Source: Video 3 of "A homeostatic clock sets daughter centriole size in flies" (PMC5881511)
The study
The authors film living, syncytial Drosophila melanogaster embryos, in which many nuclei and their centrioles lie in a layer at the cortex and divide nearly synchronously. They use fluorescent centriole proteins to measure how daughter centrioles are built during each cycle.

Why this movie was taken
It is an example of the recordings and tracking used for the measurements. The embryo is in nuclear cycle 12 and expresses Sas-6-GFP (white spots), a centriole cartwheel protein, from its own promoter; the paper says such embryos were Sas-6 mutant. A mother and its daughter cannot be resolved here and appear as one spot. Spinning-disk confocal, 13 slices 0.5 µm apart, one stack every 30 s, 21°C; presumably shown as maximum projections. Some frames carry a TrackMate (ImageJ) overlay: coloured lines are tracks, purple circles probably detected spots; the meaning of the line colours is not stated. The sequence may be replayed with the overlay. The printed clock runs to 07:00, apparently min:s although labelled "s". Cycle stage is printed. Scale bar 10 µm.

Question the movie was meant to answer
How do the position and brightness of individual Sas-6-GFP spots behave over nuclear cycle 12, and can each spot be followed?

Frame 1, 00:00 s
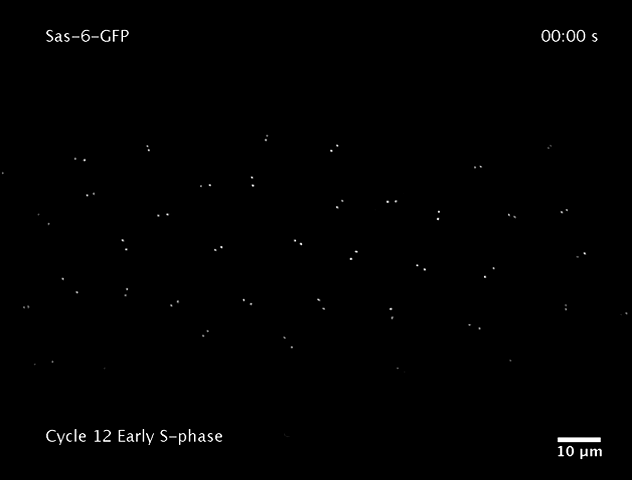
The embryo is a syncytium: its nuclei share one cytoplasm just beneath the surface and divide almost together without being enclosed as separate cells. Each nucleus is served by centrioles that organise the centrosomes and, later, the spindle poles. In fly embryos generally, the two centrioles at each spindle pole disengage around the end of mitosis, move apart, and each templates one daughter in S-phase, started by the kinase Plk4 with Ana2 and Sas-6. Sas-6 forms the ninefold cartwheel on which the daughter is built. Fly centrioles keep their cartwheels, so a spot here should report the mother's existing Sas-6 plus whatever its unresolved daughter adds; a rise in brightness would reflect cartwheel growth.

The embryo is now in early S-phase of cycle 12, according to the printed stage. Most centrioles lie in twos about 2 µm apart, with roughly 12 µm from one pair to the next, as expected if each pair belongs to one unlabelled nucleus and has recently separated. The similar spacing across the field fits near-synchronous cycling. Each spot probably is a mother starting or about to start a daughter, but one frame cannot show growth. Dimmer or single spots near the edges may reflect cortical curvature rather than less Sas-6.

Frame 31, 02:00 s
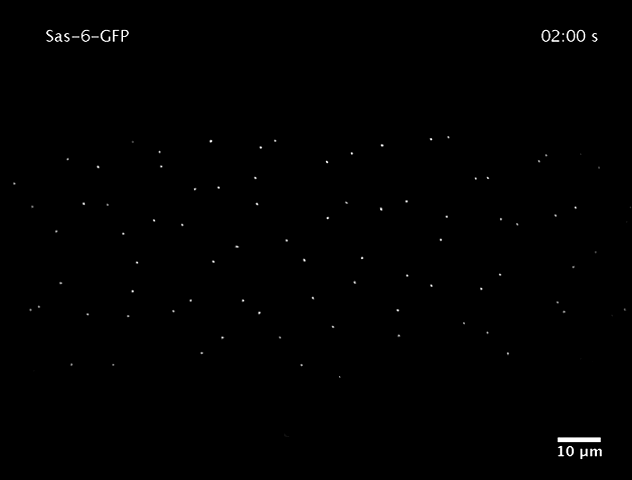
The embryo is moving its centrosomes apart around each nucleus, setting up the two poles for the coming mitosis. Paired centrioles have gone from about 2 µm to a median of nearly 6 µm apart in two minutes. They started at about 1 µm per minute and then ran at 2–2.6 µm per minute after the first half minute, so this is directed movement rather than drift. In fly embryos, dynein at the nuclear envelope and cortex and the growing actin caps help drive this early separation; neither is labelled here. The pairs also shifted together by about 2 µm, along a direction that turned, as if the cortex or the whole embryo moved.

Nearly all pairs move together, as expected from a shared cytoplasm and cell cycle. A few remain only 2–3 µm apart, perhaps because they lag or separate partly in depth. Each centriole stays a single spot, fitting a daughter too close to resolve. Extra spots at the margins probably came into view as centrioles moved into the imaged volume, not through duplication. Followed centrioles have also brightened by roughly 10–15%, as expected if new Sas-6-GFP is being built into growing daughter cartwheels, although a change in depth could contribute.

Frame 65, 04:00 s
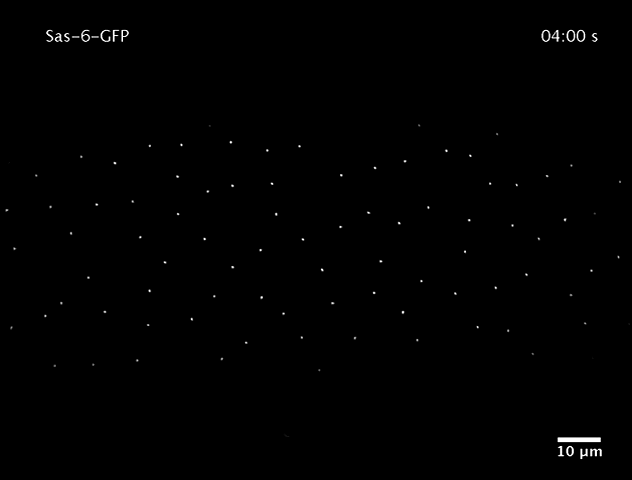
The embryo is finishing centrosome separation, with late pairs catching up and early ones slowing. Pairs that were 2–4 µm apart have mostly opened to 5–7.5 µm. One late pair widened steadily from about 3.6 to 7.3 µm, close to 2 µm per minute. Pairs already past 5 µm gained less, typically about 1.5 µm, and the widest hardly anything. This favours lateness over separation in depth for many of the narrow pairs. The convergence suggests a limit, probably set by nuclear size, as centrosomes near opposite sides of the nucleus and outward and opposing forces balance.

The whole array also shifted together by about 3.5–5 µm, with neighbours largely keeping their order, so cortical flow or movement of the embryo is likelier than individual migration. Followed centrioles remain single spots, as expected if each daughter stays engaged beside its mother. They have brightened by about another 15% in these two minutes, so daughter cartwheels are probably still adding Sas-6-GFP. The brightest spots reach the display limit, so this is a minimum.

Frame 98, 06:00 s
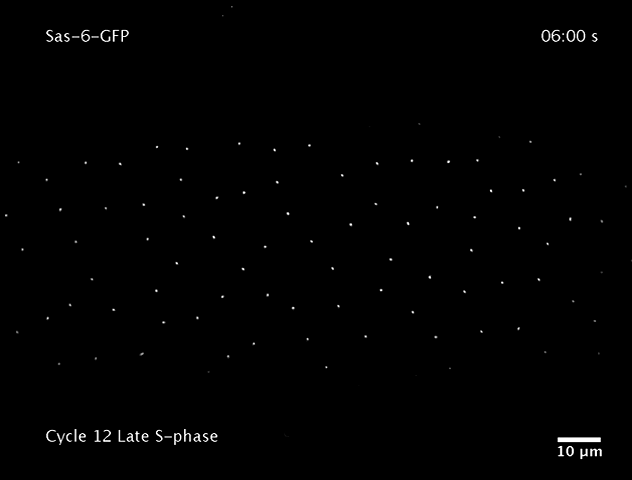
The embryo is holding its separated centrosomes near opposite sides of each nucleus as it enters late S-phase, according to the printed stage. Pairs already about 8 µm apart gained almost nothing in two minutes, while narrower ones mostly opened by roughly 0.5–1.4 µm; the median pair is now 7.7 µm apart and has scarcely changed since about 04:30. This supports the earlier idea of a limit, probably where motor and microtubule forces balance around the nucleus. The centrioles also moved together by about 1–3 µm, unevenly across the field but with neighbours in order, fitting continued movement of the cortex.

Nearly every followed centriole stays a single spot, as expected while mother and daughter are engaged. One looks elongated only at the end, too briefly to suggest separation. The steady brightening of the first four minutes has largely stopped: Sas-6-GFP levelled at about 04:30 and has risen only a few percent since 04:00. In fly embryos daughter centrioles appear to stop growing at about mid-S-phase [PMC9450887], so the cartwheels here are probably near full length. The brightest spots are clipped by the display, however, which would also flatten the curve.

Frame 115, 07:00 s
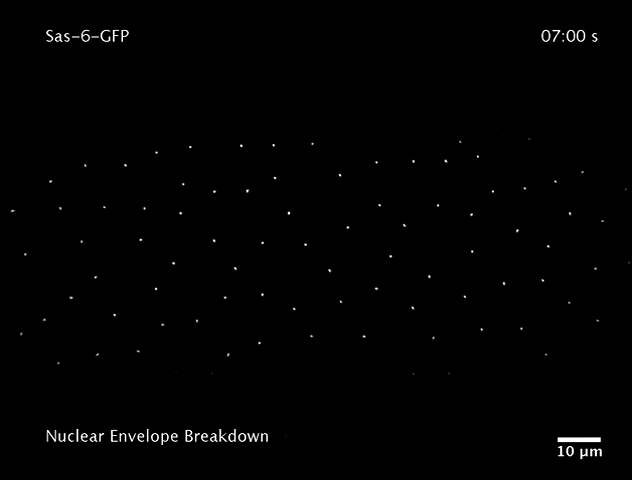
The embryo is passing from S-phase into mitosis, and nearly every centrosome pair takes a new step apart. The printed stage is now nuclear envelope breakdown, though no envelope marker is shown. After holding steady, 29 of 30 followed pairs have widened in this minute, by about 0.9 µm on average. Narrow pairs gained most, several opening from about 6.5 to 7.5–8 µm, but wide ones joined in too, and the median went from 7.7 to 8.7 µm. The field as a whole did not stretch, so the poles themselves moved apart. The earlier spacing was therefore a pause rather than a final limit. In fly embryos, dynein on the actin caps pulls the poles outward against kinesin-14 and nuclear elasticity [PMC3069073]. Probably this balance shifts outward as mitosis begins. Widening was already under way at 06:30, before the breakdown label, so loss of the envelope alone is unlikely to have started it.

Followed centrioles remain single spots, and the one that looked elongated is compact again, arguing against early disengagement, which is expected only around mitotic exit. A few marginal spots faded or appeared, probably moving in depth. Sas-6-GFP changes little in this minute, as expected if cartwheel growth has ended, although many spots are clipped.

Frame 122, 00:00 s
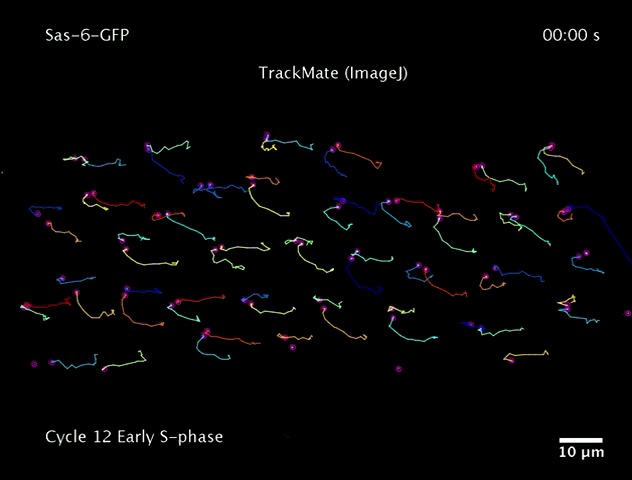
The embryo has not reunited its centrosomes: the recording has restarted in early S-phase, with partners again about 2 µm apart and TrackMate now drawing what appear to be whole paths in advance. These paths separate two motions. Partners diverge, and most clear pairs end about 7.5–9.5 µm apart, settling some partner assignments that even spacing had made uncertain. Meanwhile, pair midpoints travel roughly 7–8 µm net in a similar direction, so the cortex or the embryo probably carried them all. The partner leaving along this drift traces a long, fairly straight path; the other often starts sideways or backward, then curves round, as expected when separation and drift add or oppose.

Many paths end in a hook of about 1 µm. Partners' ends often turn away from each other, so the hooks fit a fading drift followed by a last outward step of each pair, rather than one large reversal of the whole array. Most centrioles can be followed, although some marginal spots lack tracks and one unusually long edge path may be a linking error. Paths show position, not cartwheel growth.

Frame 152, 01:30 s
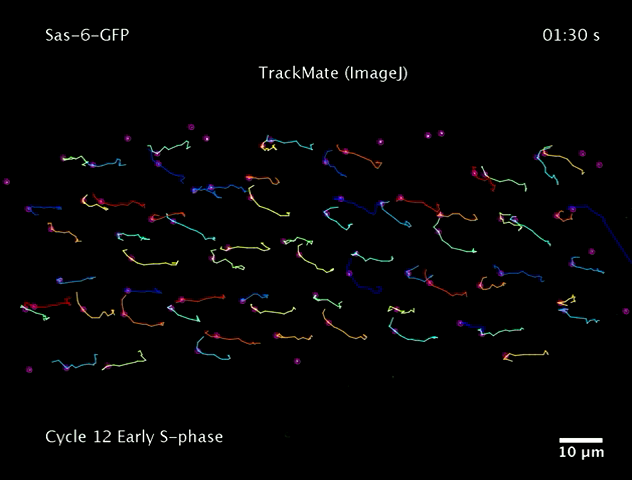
The embryo is again driving its centrosomes apart, and the replay shows that the movement starts slowly and accelerates. One clear pair opens from about 1.5 to 1.9, 3.4 and then 5.3 µm at half-minute steps. Most clear pairs reach 4 to 6 µm, but a few are still near 2 to 3.5 µm, so pairs share the timing only loosely. The acceleration fits motors gaining purchase as the microtubule asters enlarge, though neither is labelled.

Pair midpoints have moved only about 1 to 2 µm, roughly perpendicular to the longer drift their remaining paths show. The curved paths therefore reflect a turning cortical drift as well as separation. Centrioles enter along the margin this early drift leads away from, and one is lost at the opposite margin, supporting bulk movement rather than duplication. These newcomers are detected but untracked, probably because they were not followed for the whole cycle. Each followed centriole remains one spot.

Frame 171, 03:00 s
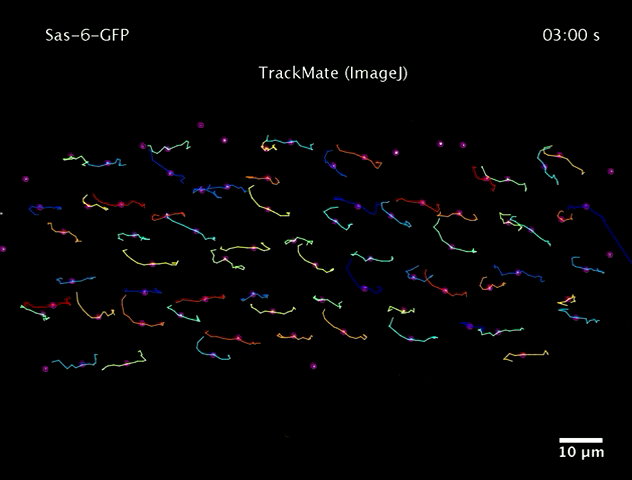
The embryo is nearing the end of centrosome separation, while cortical movement takes over as the main source of displacement. Pairs about 5 µm apart at the start mostly reach 7–8 µm, with much of the gain in the first half minute. A late pair opens steadily from about 2.3 to 5.9 µm, close to 2.4 µm per minute. Late pairs therefore keep moving as early ones slow, which fits opposing forces balancing around each nucleus rather than loss of drive across the embryo.

Pair midpoints travel about 2–4.5 µm, now along the direction of the longer paths, confirming that the drift has turned. In several pairs, the trailing centriole barely moves at first while its partner advances about 2 µm; then both advance together. Separation probably offset the drift until it slowed. Centrioles enter at the upstream margin and leave at the downstream one, again indicating bulk flow or embryo movement. Followed centrioles remain single spots, but these views cannot show how much Sas-6-GFP they have gained.

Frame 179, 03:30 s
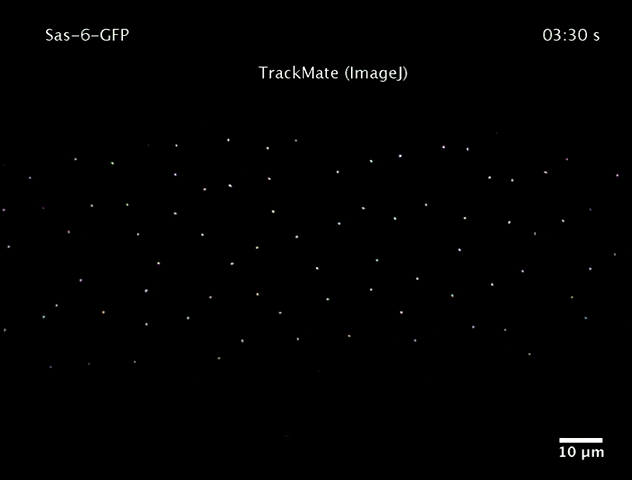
The embryo is still completing centrosome separation, with late pairs closing the gap on those already near the common spacing. In this half minute, pairs that began about 3–6 µm apart mostly opened by 0.5–1.1 µm, or 1–2 µm per minute. Most pairs already at 7–9 µm changed by 0.5 µm or less, although a few still widened by about 1 µm, one from about 7.5 to 8.5 µm. The spacing they approach is therefore a range, perhaps varying with nuclear size or local crowding.

The array also advanced by roughly 0.5–1.5 µm along the current drift with neighbours in order, so the cortex or embryo probably keeps carrying the centrioles. In some widening pairs the trailing partner hardly moves, again showing separation offsetting drift. Every clearly followed centriole remains one spot, consistent with an engaged mother and daughter. The tracking overlay has dropped out for this frame, exposing spots as bright as in the first showing of 03:30. They are about a quarter brighter than at the start of the cycle, as expected if Sas-6-GFP has been added to growing cartwheels.

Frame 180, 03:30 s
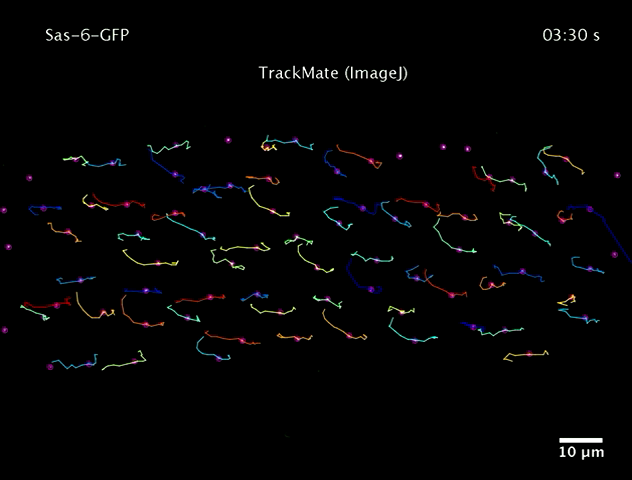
The embryo has not moved on: the clock is still 03:30 and every centriole holds its position, so only the tracking overlay has returned. It now places this moment within each centriole's whole cycle. Many centrioles have already travelled 6–10 µm and have only about 1.5–4 µm net still to go.

In several clear pairs the remaining paths run roughly parallel, and their ends lie only about 1–1.5 µm farther apart than the partners are now, about 7–8 µm. Separation is therefore largely complete for these pairs by mid-cycle. Most of their later travel will be shared, probably carried by the cortex, before the late hooks. This fits centrosomes held near a force balance well before envelope breakdown.

The odd edge path now looks more like a linking error: its centriole sits just before a straight stretch of at least 12 µm that runs out of the field, far longer than its neighbours' movements. The overlay adds nothing about Sas-6-GFP incorporation.

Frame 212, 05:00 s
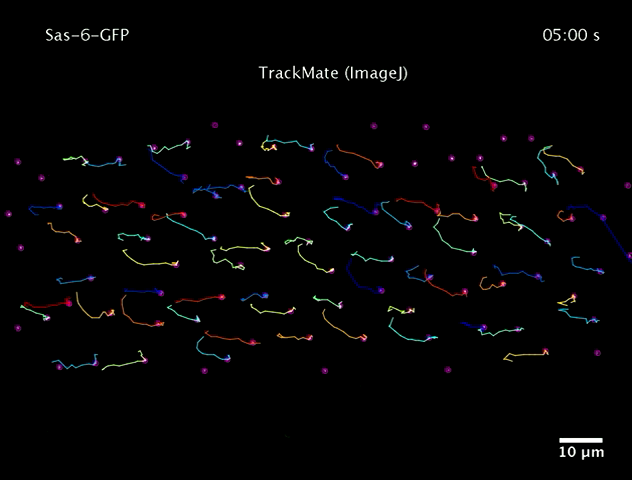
The embryo is now largely holding its centrosome spacing while the shared movement slows. Followed centrioles travel about 2.5–4 µm with neighbours in order, mostly in the first minute, then often by less than 1 µm. Many therefore sit near the hooks ending their paths, supporting a late slowing of the whole cortex or embryo. Several pairs stay at 7–9 µm, while narrower ones still widen, one from about 5.2 to 7 µm. Separation thus continues independently of the fading drift, fitting a local force balance around each nucleus.

Faint centrioles appear along both flanks, not only upstream. Sideways drift alone cannot explain this, so the cortex probably also moved relative to the imaged depth.

The odd edge path is more clearly a linking error: its straight stretch leads to where a neighbouring centriole has just arrived, so one path probably joins two centrioles. Followed spots stay single, and cartwheel growth remains unreadable here.

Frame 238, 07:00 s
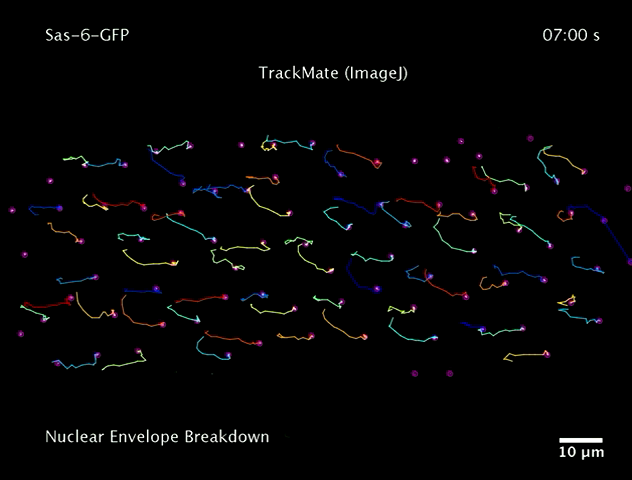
The embryo enters mitosis with a late, shared step of pole separation. Little changes until about 06:00, when the median pair is still 7.7 µm apart; then nearly every pair widens, reaching about 8.7 µm by the printed envelope breakdown. Narrower pairs gain most, several going from about 6–7 to 7.5–8.5 µm, but wider ones move too, one from about 8 to 9 µm. Almost all pairs act in the same minute, which fits a common cell-cycle signal acting on a local force balance at each nucleus.

The shared drift has nearly stopped, with only a small backward shift of a few tenths of a micrometre. Most centrioles move about 0.5–2 µm in mixed directions, and partners often move oppositely, so the hooks ending many paths are mostly this local outward step. Pairs also turn slightly, typically by 5–6° over the two minutes and at most by about 19°. Turning was no greater than earlier, so it is not a special late phase. Microtubule forces on the centrosomes probably drive the outward step.

Several centrioles along the flanks disappear while few appear, so the cortex has probably shifted again in depth. Followed spots remain single, fitting engaged mothers and daughters, but Sas-6-GFP incorporation cannot be read from this overlay.

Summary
The embryo keeps many nuclei in one cytoplasm, so their centrosomes follow a nearly common schedule. In fly embryos, each mother centriole templates one daughter during S-phase on a Sas-6 cartwheel, while motors and microtubules move the centrosomes apart to become spindle poles.

At 00:00, most centrioles lay in pairs about 2 µm apart. Separation sped up after the first half minute to 2–2.6 µm per minute, reaching a median of 5.9 µm at 02:00. Early pairs then slowed while late ones kept opening, and from 04:30 to 06:00 the median held at about 7.7–7.8 µm. In the last minute nearly every pair widened again, to about 8.7 µm at the printed envelope breakdown (07:00). A local force balance around each nucleus probably sets the pause and shifts outward at mitotic entry.

Over the same time the Sas-6-GFP spots brightened by at least 35–40%, mostly before 04:30, as expected from cartwheel growth. A shared drift, turning through about a right angle, carried neighbours together until about 05:00, then faded. Followed centrioles stayed single spots, consistent with engaged mother and daughter. The second pass is the same cycle replayed with tracks.

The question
The movie answers much of this. Position is clear: centrioles separate as partners, share a turning drift, pause, then step apart once more, as shown by the plain views at 00:00, 06:00 and 07:00 and the tracked views at 01:30 and 07:00. Most interior centrioles can be followed throughout. Many near the margins are detected without tracks, as cortical movement carries them in or out of view. At 07:00, one path near the edge carries two detected centrioles, so it is probably a linking error.

Brightness is partly answered by the plain views. Followed spots gain Sas-6-GFP roughly steadily from 00:00 to about 04:30, then gain little. This fits daughter centrioles appearing to stop growing at about mid-S-phase in fly embryos [PMC9450887]. The rise is a minimum, because the share of spots reaching the display limit grows from about one in eight to half. The same clipping makes the levelling less certain than the rise: the few spots never clipped, mostly dim ones near the margins, still brightened somewhat late. The unresolved mother and daughter also cannot be measured separately, and changes in depth may contribute.

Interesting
1. Late pairs kept separating while early pairs slowed, and nearly all ended at about 7.5–10 µm. Each nucleus may limit its own pole spacing. I am fairly confident of the convergence, less of the cause. Labelling nuclei and microtubules, measuring spacing against nuclear diameter, and acutely inhibiting dynein would test it.

2. After a pause of about 1.5 minutes, 29 of 30 followed pairs widened by about 0.9 µm on average between 06:00 and 07:00, while the array itself did not stretch. Rising Cdk1 activity could tip the balance between outward dynein pulling and inward kinesin-14 and nuclear elasticity, a balance proposed for these embryos [PMC3069073]. The widening is clear; the trigger is a guess, and it began before the breakdown label. Filming with an envelope marker and delaying mitotic entry would test it.

3. The drift turned by roughly a right angle between the first 1.5 minutes and the following minutes, then faded before envelope breakdown. Cell-cycle-linked actomyosin or cytoplasmic flow could do this, although in fly embryos such flows become much smaller from cycle 7 onward [PMC10645513]; movement of the whole embryo is also possible. The motion is clear; its link to the cycle is a guess. Imaging yolk, myosin and a fixed eggshell reference over several cycles would separate these.

